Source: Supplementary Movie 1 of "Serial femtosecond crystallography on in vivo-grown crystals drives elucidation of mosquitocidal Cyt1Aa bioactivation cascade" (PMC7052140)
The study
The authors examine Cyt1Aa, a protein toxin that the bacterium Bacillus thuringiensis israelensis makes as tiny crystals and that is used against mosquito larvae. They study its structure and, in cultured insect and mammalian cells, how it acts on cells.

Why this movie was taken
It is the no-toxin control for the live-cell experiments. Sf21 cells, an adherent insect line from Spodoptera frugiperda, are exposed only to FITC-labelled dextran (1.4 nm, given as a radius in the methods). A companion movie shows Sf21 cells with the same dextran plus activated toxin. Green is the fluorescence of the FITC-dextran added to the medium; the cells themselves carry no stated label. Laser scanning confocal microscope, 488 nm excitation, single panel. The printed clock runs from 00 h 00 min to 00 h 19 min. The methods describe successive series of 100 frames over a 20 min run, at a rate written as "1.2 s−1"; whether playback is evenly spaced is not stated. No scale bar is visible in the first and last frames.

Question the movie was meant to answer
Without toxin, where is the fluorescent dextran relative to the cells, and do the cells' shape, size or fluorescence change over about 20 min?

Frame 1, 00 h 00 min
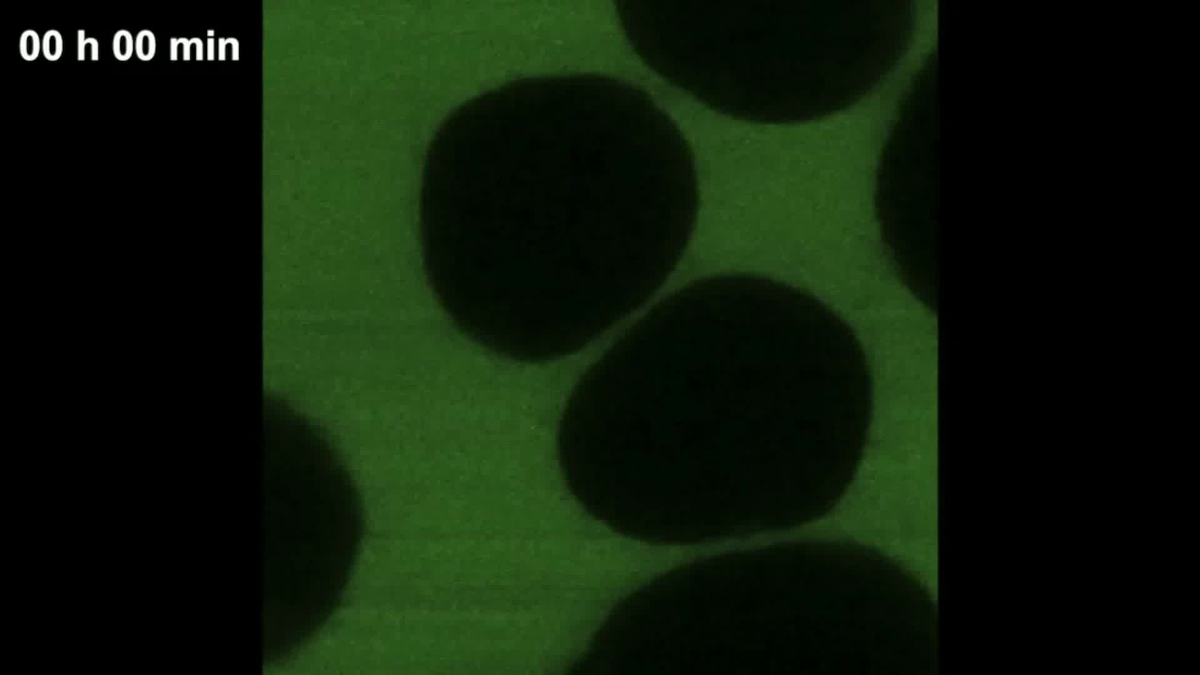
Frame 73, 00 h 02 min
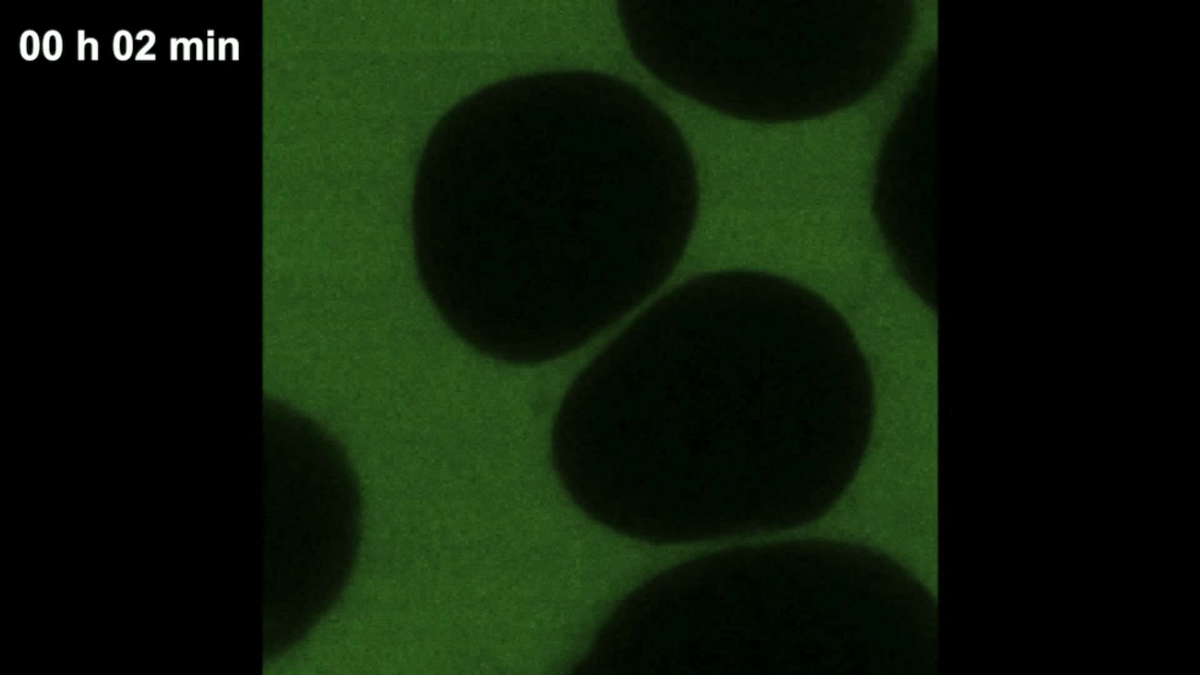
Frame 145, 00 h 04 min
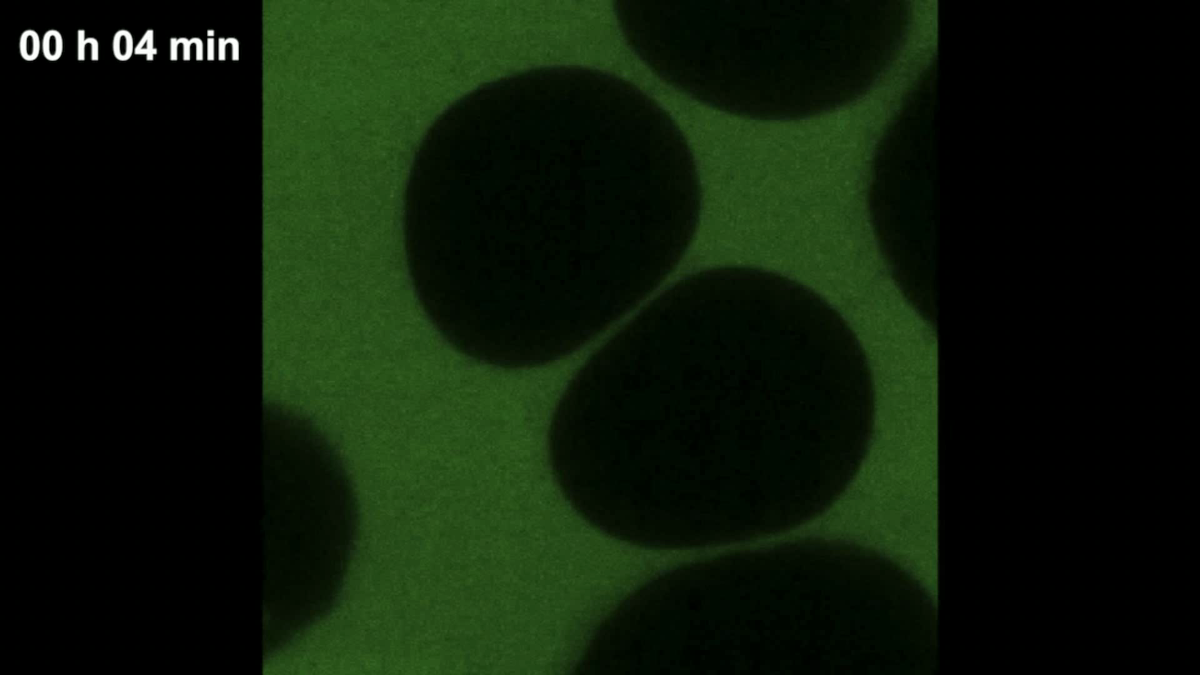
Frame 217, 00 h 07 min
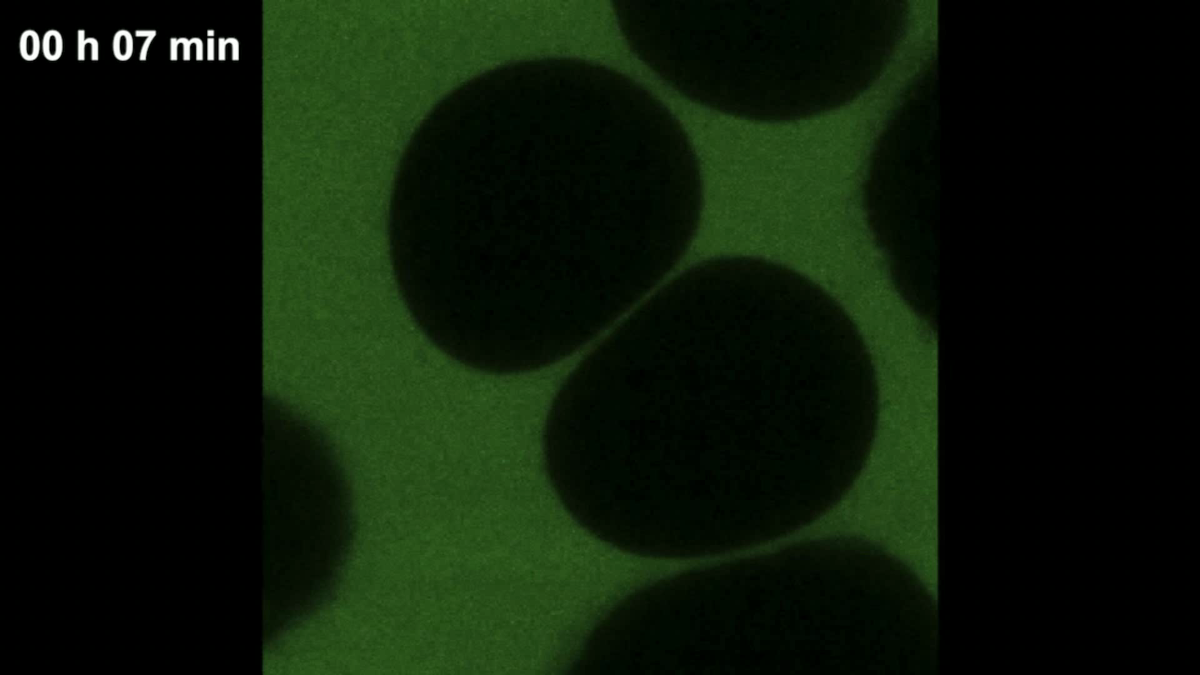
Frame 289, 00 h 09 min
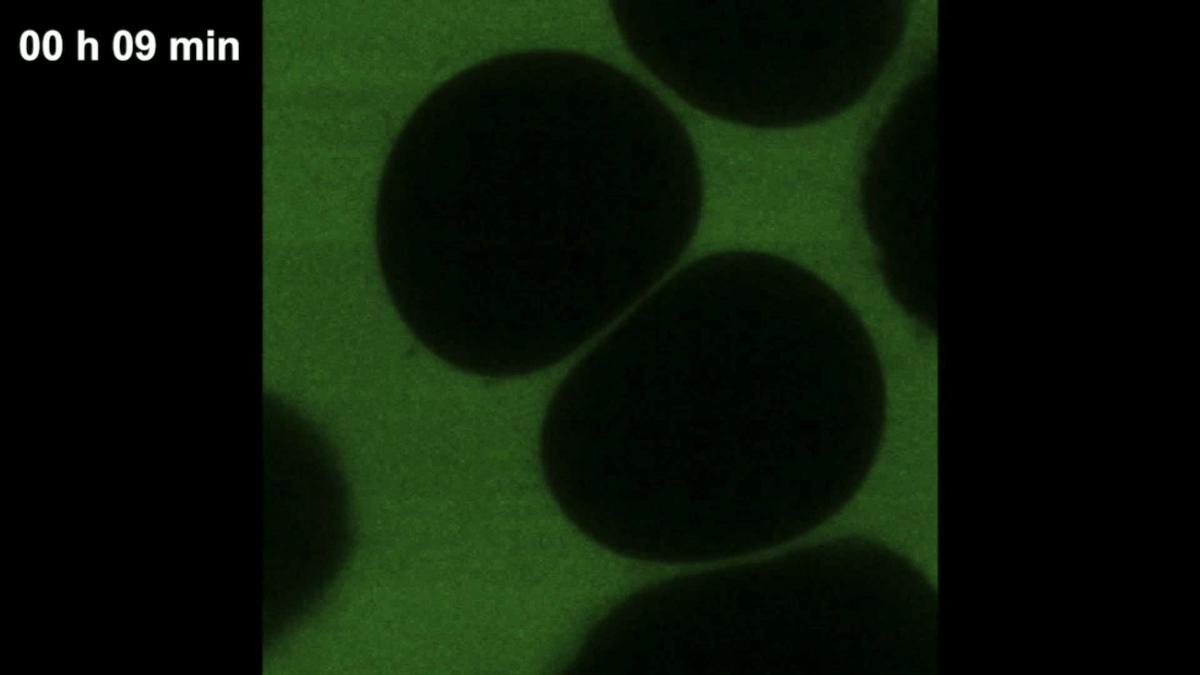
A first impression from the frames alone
Toxin-free cells enlarge for 19 min with no volume recovery while staying sealed to dextran. The frames show the upper central cell's section widening by about 30% and the lower by about 20-25%, while both interiors stay dark. Neither plateaus or shrinks. Many animal cells answer swelling by releasing ions and organic solutes within minutes, so a lasting absence of recovery would be notable. The likely reading is water entry driven by continuing solute gain, light stress or the medium. Flattening onto the substrate at constant volume remains possible. It matters for the study because enlargement alone cannot then be read as a toxin effect.

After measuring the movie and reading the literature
Some untreated control cells enlarge while staying sealed
In the no-toxin control movie, 2 of 2 whole insect cells grew by about half in cross-section over 19 minutes while keeping the dye out, but a second control field printed in the paper barely grew, so enlargement is neither universal nor, by itself, a sign of the toxin.

No cell heights were recorded, so the key test, volume, cannot be made from these files. What can be tested is section area, and there the observation holds. In 2 of 2 whole toxin-free Sf21 cells the section grows to 1.53 and 1.43 times its start while the interior stays dark. Growth begins slowly, then runs nearly steadily with slight late slowing; there is no plateau. Of four cut-off neighbours, right and top advance, bottom barely changes, and left shrinks before recovering.

Focus wander contributes something. The upper cell's edge sharpens in the first minutes, the low-threshold area grows slightly more than the high-threshold area, and small jumps mark probable joins between stacks. In the top and left cells these jumps oppose the local trend, as refocusing would. Yet subtracting them leaves about 47% and 39%, and the upper edge then keeps one width through most of the growth, whereas sloping edges in the same field read about twice as wide. The lower cell's outer edge profile and the right cell's edge broaden, so this argument rests mainly on the upper cell. Flattening at constant volume is not excluded; falling haze inside the cell speaks weakly against it. I put real swelling at about two in three.

The counts narrow the claim. In movies, the one other toxin-free cell, an NIH fibroblast, shrinks 5% and then reaches a net 37%. But in the second control fields of Supplementary Fig. 13, 0 of 2 cells measured by eye grow appreciably between 5 and 20 min. Altogether 3 of 5 toxin-free cells, in 2 of 4 fields, enlarge. This is a property of particular preparations or imaging conditions.

For the study, enlargement alone does not mark toxin action: before dextran enters, the single Sf21 toxin cell has grown 8% at about 7 min, against 18% and 13% in the controls. Three cells cannot compare rates. Dextran entry still separates the conditions, so the main conclusion is untouched.

The first reader's mechanism is untested. Absence of recovery shows failed regulation only if the stimulus is known; osmolarity is not stated for this assay and light was not varied.

The paper prints this enlarging field in Supplementary Fig. 13 from 7 min, without comment. Persistent swelling without recovery is known as necrotic volume increase. What is left is a control warning. Z-stacks, fields imaged only at start and end, and matched vehicle would decide it.

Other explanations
(1) Focus moving through fixed cells, main cause about 0.15. For: early edge sharpening, threshold asymmetry, jumps at probable stack joins where top and left cells step up against their own trends, left-cell dip and recovery. Against: constant upper-cell edge width during most growth; 2 of 2 whole cells rise throughout while the left cell falls and rises; removing jumps leaves +47/+39%. Axial blur is unknown, so not closed.
(2) Flattening, spreading or cell-shape change at constant volume, about 0.17. It needs height to fall about 35% (upper cell). For: adherent cells, no z-stack. Against: no sloped rim develops in the upper cell, haze falls. The NIH cell rounds (circularity 0.67 to 0.80, length -2%, width +39%), opposite to spreading, but rounding alone can change a section.
(3) Threshold, bleaching or magnification, about 0.01: three thresholds agree; neighbours do not scale together.
(4) Causes if swelling is real, all untested, rough guesses: dilution by vehicle of unstated osmolarity 0.4; light stress 0.3; handling, temperature or ill health 0.3. The second Sf21 control has a smaller scale bar and apparently higher zoom yet barely grew, which does not favour a simple light-dose effect, but its dose is unknown. Dextran at 4.5 mg/mL of about 4 kDa adds about 1 mOsm (arithmetic).

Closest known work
Nearest opened: PMC8299559 (keyword passages), a review of persistent cell swelling, "necrotic volume increase", from net salt gain with impaired recovery. Same: sustained enlargement without recovery. Differs: true volume, mammalian cells, acid or ischaemia, cell death. Left as new: only that a small number of toxin-free Sf21 cells (2 of 3 measured) enlarge in section for 19 min while excluding 1.4 nm dextran, in a published control.
PMC6503997 (opened, keyword passages): says Cry1Ca pores cause swelling and death; uses related Sf9 cells. Differs: toxin-driven; no control time course in passages seen.
PMC3464265, PMC3595206 (abstracts only): Drosophila swelling-activated chloride channel, Bestrophin 1. Differs: hypotonic stimulus, other species.
PMC2809319 (abstract only): kidney cells swell in about a second in hypotonic medium. Differs: much faster, imposed.
Searches on light stress and dextran returned mostly irrelevant hits, so absence is weak evidence.

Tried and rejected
Dimming as source of growth (three thresholds). Uniform magnification or drift (neighbours differ). Stack-join jumps as the whole effect (about 6% of 53%). Jumps as growth during unrecorded pauses: not enough alone, since top and left cells jump up against falling trends. My first reading of a growth peak at 8-11 min: withdrawn, inflated by the jump at frame 281. Edge-width test was checked against visibly sloped cells. Scripts at checks (no output) and 20 (failed) not used. Areas after dextran entry in toxin movies not used (outline lost).

